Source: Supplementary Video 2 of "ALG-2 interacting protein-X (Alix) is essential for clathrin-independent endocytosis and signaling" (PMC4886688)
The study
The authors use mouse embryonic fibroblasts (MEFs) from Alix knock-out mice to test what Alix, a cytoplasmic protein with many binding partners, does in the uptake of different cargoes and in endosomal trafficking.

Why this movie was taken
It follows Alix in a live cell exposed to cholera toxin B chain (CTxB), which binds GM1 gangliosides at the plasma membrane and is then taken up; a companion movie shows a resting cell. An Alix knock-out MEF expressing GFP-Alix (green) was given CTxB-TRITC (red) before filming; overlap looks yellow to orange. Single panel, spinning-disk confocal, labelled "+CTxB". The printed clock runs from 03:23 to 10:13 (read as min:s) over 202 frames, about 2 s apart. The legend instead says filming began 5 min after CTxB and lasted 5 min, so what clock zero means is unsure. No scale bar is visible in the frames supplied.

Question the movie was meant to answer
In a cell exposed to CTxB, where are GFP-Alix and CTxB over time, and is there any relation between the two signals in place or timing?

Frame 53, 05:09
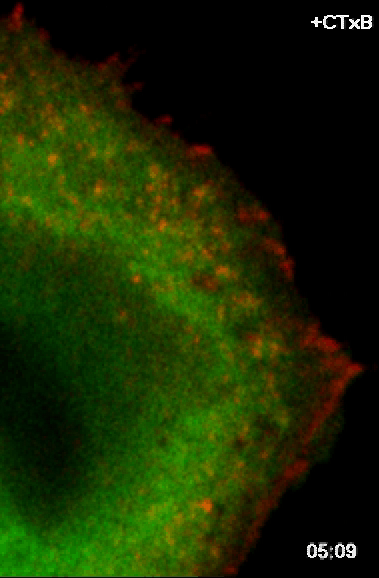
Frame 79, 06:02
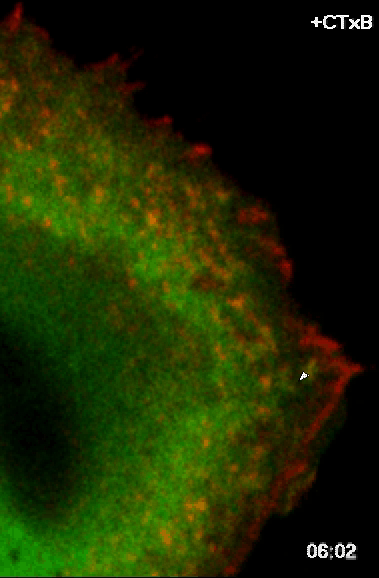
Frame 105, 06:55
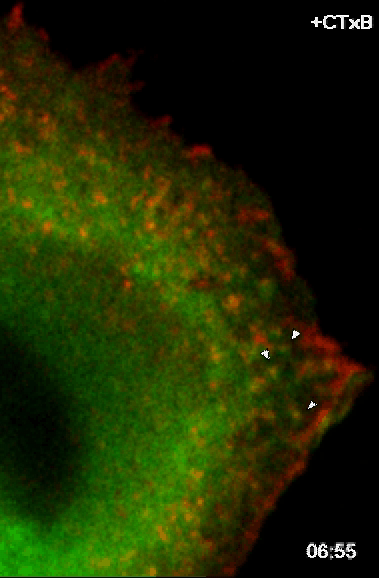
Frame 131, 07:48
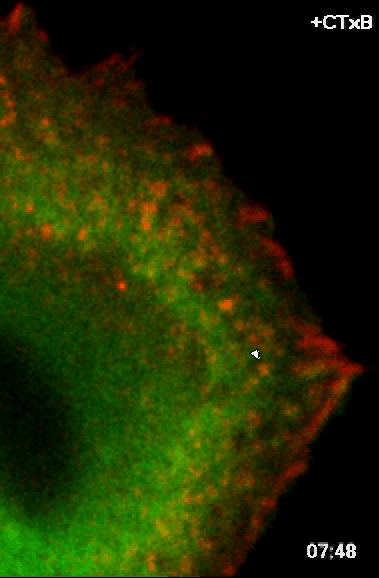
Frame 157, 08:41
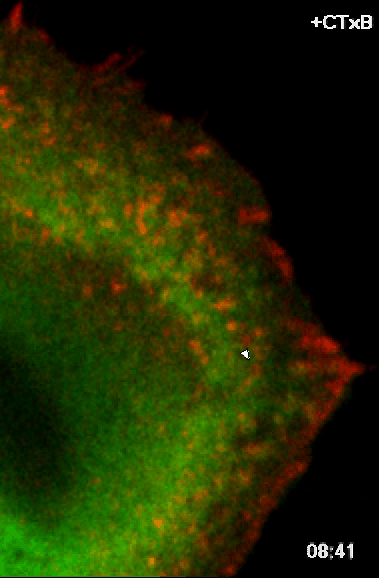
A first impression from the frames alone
GFP-Alix edge band moving toward the corner and internal Alix spots occur in the same minute. Seen: from about 06:06 an Alix band lines the lower edge. Its brighter part shifts toward the corner and ends near 07:17. In the same interval several separate Alix spots appear behind the corner, and this stretch is otherwise sparse in such spots. Some (near 06:41, above the corner) show little CTxB at first. Inference: a shared local trigger, such as a calcium rise, phosphoinositide change or actin wave, could recruit Alix to folding edge membrane and nearby vesicles together. Known from other work: calcium-bound ALG-2 can recruit ALIX to membranes in vitro. Simpler readings are chance coincidence, or a ruffle that folds cytosol and vesicles into the optical section.

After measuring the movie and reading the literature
Alix edge band and spots: no coupling shown
In one filmed cell the protein Alix brightened along a folding edge and in nearby spots around the same time, but only 8 of 29 bright spots began in that period (6 expected by chance), so the film gives no evidence that the two are linked.

No volume marker or calcium, lipid or actin reporter was filmed, and there is one CTxB-treated cell, so cause cannot be tested. What can be tested, timing, came out against a link.

Alix did line the lower edge. A thin lamella protruded and folded back; green appeared at 06:02-06:06, spread both ways, and broke up by about 06:39. A second protrusion nearer the corner then carried another band, still visible at 07:24-07:28. The apparent run toward the corner is thus two folds in succession.

The spots behind the corner were also real, but were not special to that minute. Of 29 bright tracks with a seen start, 8 began in f79-119, where 6.0 are expected by chance (p=0.44); 4 began in f63-78, and 15 after f119. Bright spots stepped up at about f63, before the band, and stayed up afterwards. Count against edge signal was not significant at four thresholds (p=0.10 to 0.64). Two measures lean the other way: spots above 0.4 contrast gave r=0.34, p=0.10, and overall corner contrast r=0.43, p=0.19. With two main bouts a weak coupling could be missed.

Is the edge band recruitment or thickness? Along the lower rim green rose 2.5-fold and CTxB 2.2-fold, as a fold would give. But green led slightly at onset, and the paper's Fig. 5a shows a band with little CTxB in another cell. GFP alone also looks brighter at some edges in Fig. S4f. I leave this open. A tempting rule, that bands mark retraction, was narrowed: 3 of 5 band components were mainly on retracting edge, and only 7 of 15 retractions had a band.

Video 1, probably the same cell before toxin (outline overlap 0.88), has its own fading edge band at the lower left while corner spots increase. Toxin is therefore not needed for either, and their trends differ. This is not an independent cell.

The source paper already states leading-edge enrichment and transient Alix spots, and suggests calcium/ALG-2. PMC9200306 shows that mechanism at synapses and PMC9436306 on GUVs; neither concerns ruffles. PMC7319585 describes recurring endophilin patches at leading edges.

Verdict: overlap of a ruffle with ongoing spots, about 70%. The shared trigger is unsupported, not disproved.

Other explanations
(a) Shared local trigger (calcium/ALG-2, phosphoinositide, actin): about 12%. For: bright-spot rise from f63, p=0.10; corner rms 0.108 at f24-36 near the earlier small fold, 0.083 at f40-64, 0.131 at f79-119. Against: spots step up before the band and outlast it; onsets at chance. No reporter: mechanism untested. (b) Ruffle brings cytosol and vesicles into the optical section, producing both: about 13%. For: GFP alone also looks brighter at some CTxB-rich edges (Fig. S4f). Against: several compact spots precede the fold and lie behind it. (c) Display, drift, bleaching: about 5%. No near-duplicate frames; but spot counts also rise slowly in the 'upper' control area (0.8 to about 6 per 1e4 px), so a global change in contrast may contribute. (d) CTxB needed for the edge band: disfavoured, since a band is present in Video 1 without red signal.

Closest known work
Nearest: PMC4886688 (source, opened in passages): same leading-edge enrichment and same spots; what it lacks is the time comparison, which here comes out negative. PMC9200306 (opened, passages): calcium-dependent ALG-2 recruitment of Alix to active synapses, needed for bulk endocytosis; same protein, but neurons, no edge folds. PMC9436306 (opened, passages): ALG-2 recruits ALIX to negatively charged GUVs; in vitro. PMC7319585 (opened, passages): recurring endophilin patches, 5-15 s, prominent at the leading edge, pathway used by cholera toxin; not Alix. PMC9531180 (opened, passages): Alix dimer associates with F-actin; no live edge band in passages read. Abstract only: PMC6491720 (ALG-2/ALIX at wounds), PMC5730206 (IQGAP1 at retracting edges). What is left as new: only a description of edge bands during folding in one cell.

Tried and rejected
Low-threshold single-frame spot detector: noise-dominated, about 40 per 1e4 px, replaced. First run of it gave no output. Rim ratio near the corner: confounded by the fixed red line. Pooled retraction link (r=-0.31, p=0.02): weakened because pixels are not independent and only 7 of 15 retractions carry a band, including none for the large ones at f37-52 and f55-77. My earlier statement that band green never outshines the cell body was too strong: one frame (f27) had max 96 against a body median of 91 (still below p95 of 123). Searches for Alix at ruffles returned no direct report among abstracts; absence there is not proof.

